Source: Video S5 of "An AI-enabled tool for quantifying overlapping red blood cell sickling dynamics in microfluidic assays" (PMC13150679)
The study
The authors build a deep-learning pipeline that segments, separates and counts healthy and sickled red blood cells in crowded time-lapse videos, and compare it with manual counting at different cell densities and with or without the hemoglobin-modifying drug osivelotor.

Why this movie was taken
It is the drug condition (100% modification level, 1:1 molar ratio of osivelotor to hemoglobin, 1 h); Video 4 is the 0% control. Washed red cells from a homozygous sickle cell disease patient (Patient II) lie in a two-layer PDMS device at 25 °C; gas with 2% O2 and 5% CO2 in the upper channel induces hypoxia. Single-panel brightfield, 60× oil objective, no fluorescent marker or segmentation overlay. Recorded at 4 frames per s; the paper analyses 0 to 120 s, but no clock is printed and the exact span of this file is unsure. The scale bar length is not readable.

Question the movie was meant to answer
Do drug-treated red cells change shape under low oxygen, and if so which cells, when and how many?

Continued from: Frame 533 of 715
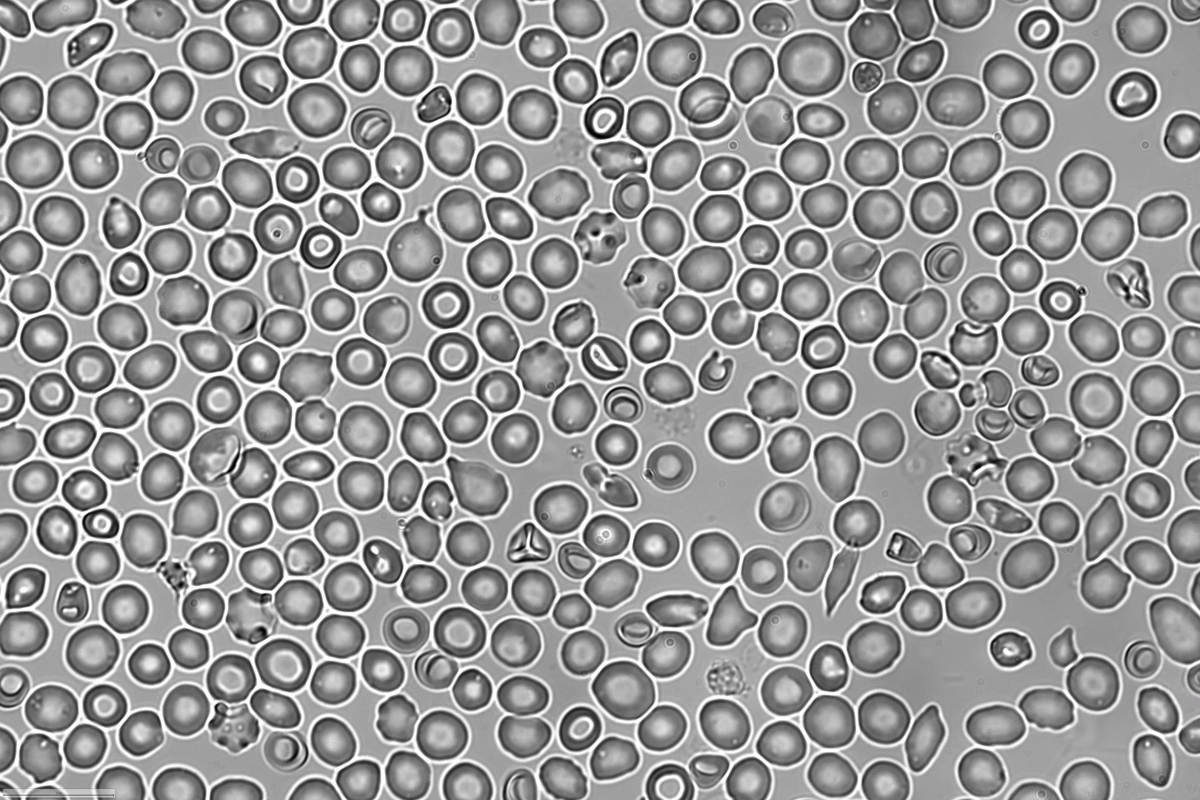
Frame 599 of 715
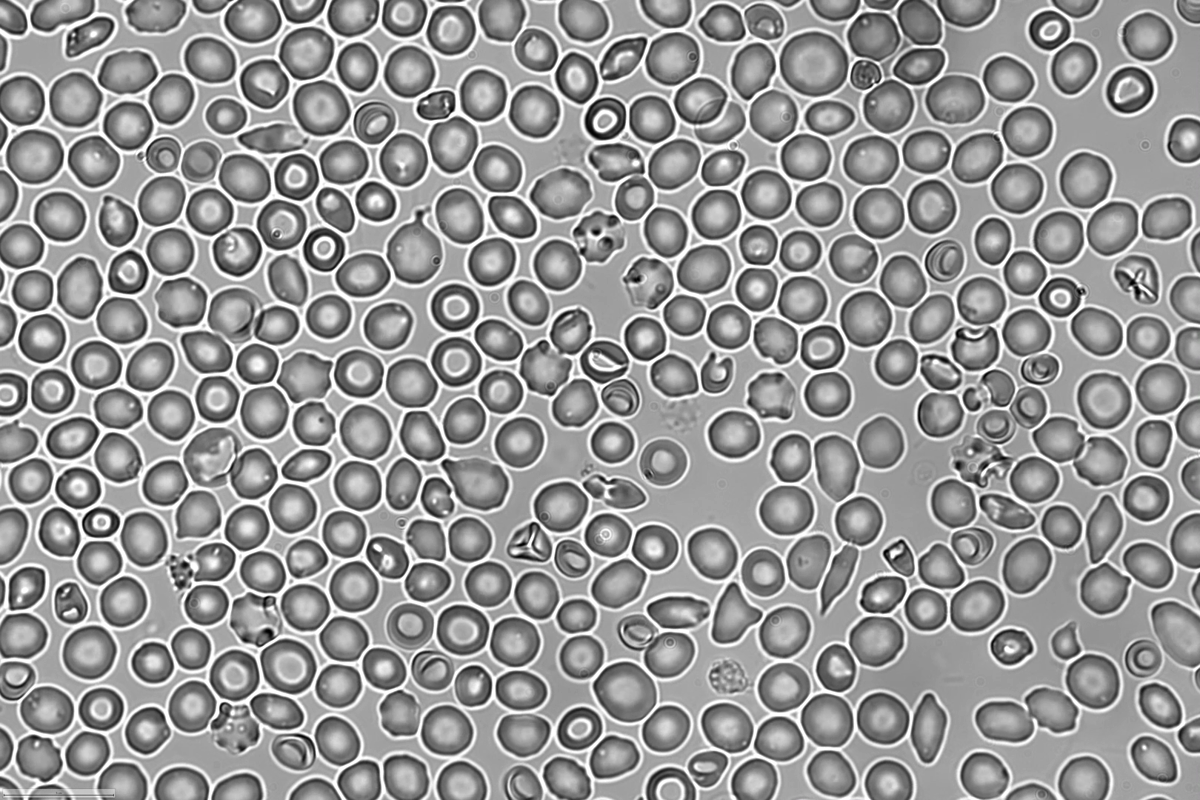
The red cells are now holding their recovered, unsickled state: I see no clear return of mottling in about 16 s (if frames are 4 per second). The former converts remain smooth discs or ovals, as expected if reoxygenation has returned most HbS to the soluble R state. This quiet period cannot show how long protection lasts, because the first conversion also came only after a lag of roughly this length.

Recovery has a slow tail. The cell beside the open area that still held a trace of a fold has relaxed into an even disc, and another former convert lost its last crease only near frame 575, so membrane bending took seconds longer to clear than the mottling.

In the crowded region, one former convert gained small specks from about frame 545, but they came in from its rim and have stayed local. Another round cell keeps the localised specks it carried during hypoxia, although the fibres elsewhere have melted. Attached particles or vesicles are therefore likelier than polymer in both.

Spindle-shaped, strongly spiculated and cup-like cells persist. Since oxygen probably no longer limits them, a remodelled membrane or lasting dehydration is the better explanation for their shapes.

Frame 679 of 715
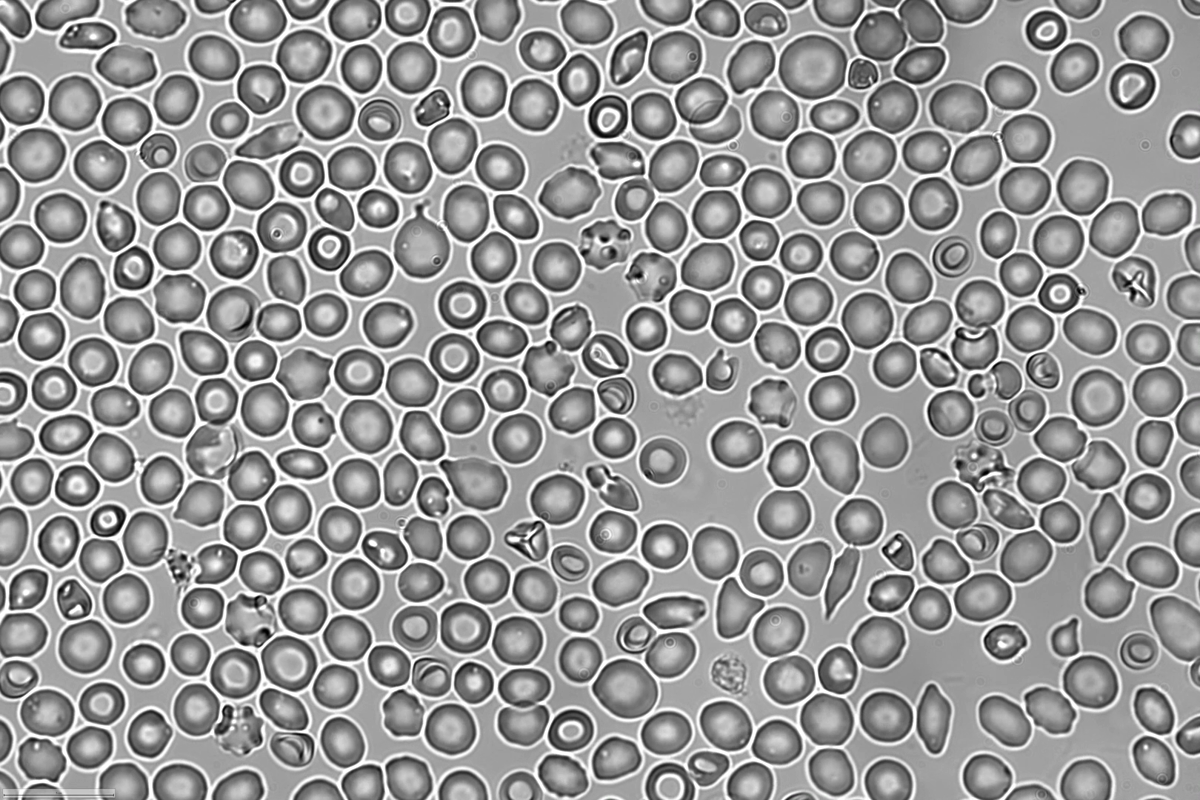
The red cells stay unsickled. I see no clear new mottling or lobing in about 20 s (if frames are 4 per second), and former converts remain smooth discs or ovals. The quiet period has now lasted nearly 40 s since most cells recovered, whereas about twenty-five cells had turned by a comparable time at the start. Oxygen has therefore probably stayed high enough to keep most HbS soluble. This shows reversibility, not a stronger drug effect.

In the crowded region, the cell with a local bright speckle still carries it, but the speckle moves from one side across the centre to the other while the outline stays round. A particle or vesicle carried around as the cell turns remains likelier than a fibre domain.

Some cup-like and small dense cells change appearance by tilting. Spindle-shaped and spiculated cells keep their form even after this longer recovery, which further favours lasting membrane or volume changes over remaining polymer.

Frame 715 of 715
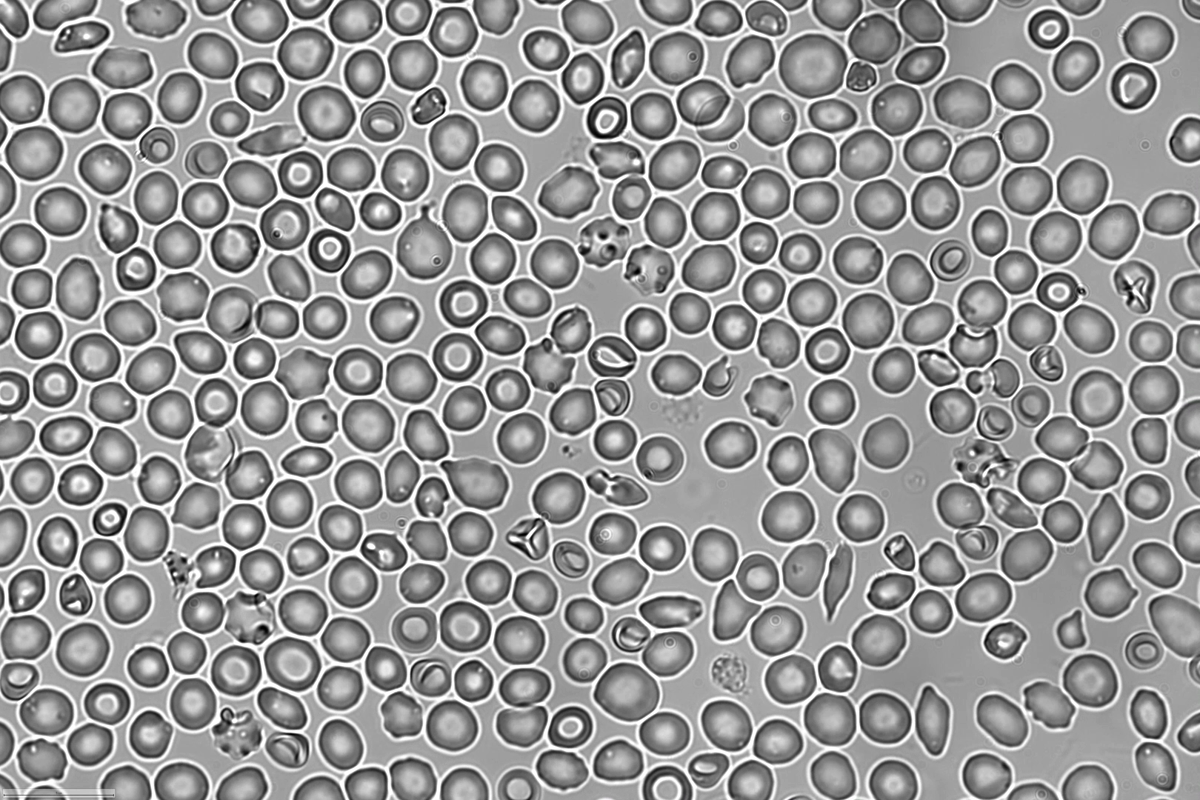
The red cells end the movie unsickled: over these last 9 s (if frames are 4 per second) I see no clear new mottling, and the former converts stay smooth. The quiet has now lasted almost 50 s since recovery, so HbS is probably still oxygenated enough to remain soluble.

What does change is orientation. In the crowded region, bright specks on one cell slide to its rim within about 3 s, probably a spicule or attached particle on a turning cell. Spindle-shaped and spiculated cells persist, as expected of remodelled membranes.

Overall, roughly fifty-five cells converted, about one in six of those in view, at scattered times, then recovered nearly together. That reversal began about 126 s in, some 10 s after the second field-wide jolt, which fits a gas switch followed by the time oxygen needs to reach and reload the hemoglobin. Most cells never visibly sickled, although smooth cells could still have held some polymer. In the study's untreated control movie nearly every smooth cell turned mottled, which supports osivelotor protection, though that is one field against one field.

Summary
Red cells carrying hemoglobin S stay flexible while HbS is oxygenated and soluble. As oxygen falls, T-state HbS can polymerise after a delay that depends steeply on concentration (PMC7334536), and the fibres then load the membrane skeleton. At the start most cells were smooth, with a minority already spindle-shaped, spiculated or folded. Times assume 4 frames per second. A field-wide jolt at about 5 s probably marks the switch to low oxygen. From about 17 s, scattered smooth cells turned mottled, and many then became lobed or folded. Recruitment was fastest between about 22 and 43 s (about twenty cells), then fell to two to five per interval by 75 to 117 s. Roughly fifty-five cells, about one in six, had converted by then, and most stayed smooth. A second jolt came at about 116 s. Mottling then faded at about 126 to 130 s, nearly together across the field, probably because oxygen returned and the fibres melted. Former converts regained smooth outlines, a few folds taking longer, and stayed smooth until the end at about 179 s. Spindle-shaped and many spiculated cells persisted, probably because their membranes were already remodelled.

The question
Some treated cells do change shape under low oxygen: a scattered minority of initially smooth cells, roughly fifty-five or about one in six, from 17 s to nearly 117 s. Frames 91, 175 and 243 show the main wave, frames 301 to 467 the slow tail, and frame 533 the reversal, which supports polymer as the cause. Counting in a crowded field makes the number approximate. Smooth cells may hold undetected polymer or simply have longer delays. Neither oxygen level nor drug occupancy is visible, so the movie cannot say why these cells converted. The untreated control movie of the same study gives the comparison: 109 of 113 followed smooth cells became mottled, half of them by about 19 s. That supports a strong protective effect of osivelotor, but it rests on one field of each, and the control field is less crowded.

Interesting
1. Onset spread over more than 90 s, but most recovery took about 4 s. Nucleation probably sets each cell's onset, whereas melting needs no such delay. Half the mottling was lost about 11 s after the second jolt, against about 15 s in the control, as expected if bound drug helps hemoglobin reload oxygen, though gas delivery may differ between runs. I am fairly confident of the contrast, less so of the cause. Repeated hypoxia cycles with an oxygen sensor would show whether the same cells convert in the same order.

2. Early converts went from smooth to mottled throughout in about 1 to 3 s, while most converts after about 54 s began with one crease or dark patch that took some 5 to 20 s to spread. Late cells probably nucleate fewer fibre domains, in line with the known rule that gradual deoxygenation gives elongated cells and rapid deoxygenation granular ones (PMC5367819). I am confident of the pattern, less so of the cause. Polarisation or quantitative phase imaging under fast and slow deoxygenation could count domains against hemoglobin concentration.

3. Smaller cells converted more often: 17 of 58 in the smallest quarter of followed cells against 6 of 58 in the largest, yet size did not clearly predict when a cell converted, and some small, dark-rimmed cells never changed. Higher concentration in small cells could raise the odds, with uneven HbF or drug occupancy adding the scatter. Size is a weak proxy, so my confidence is low. Measuring single-cell hemoglobin concentration before hypoxia and staining the same cells for HbF afterwards would test it.

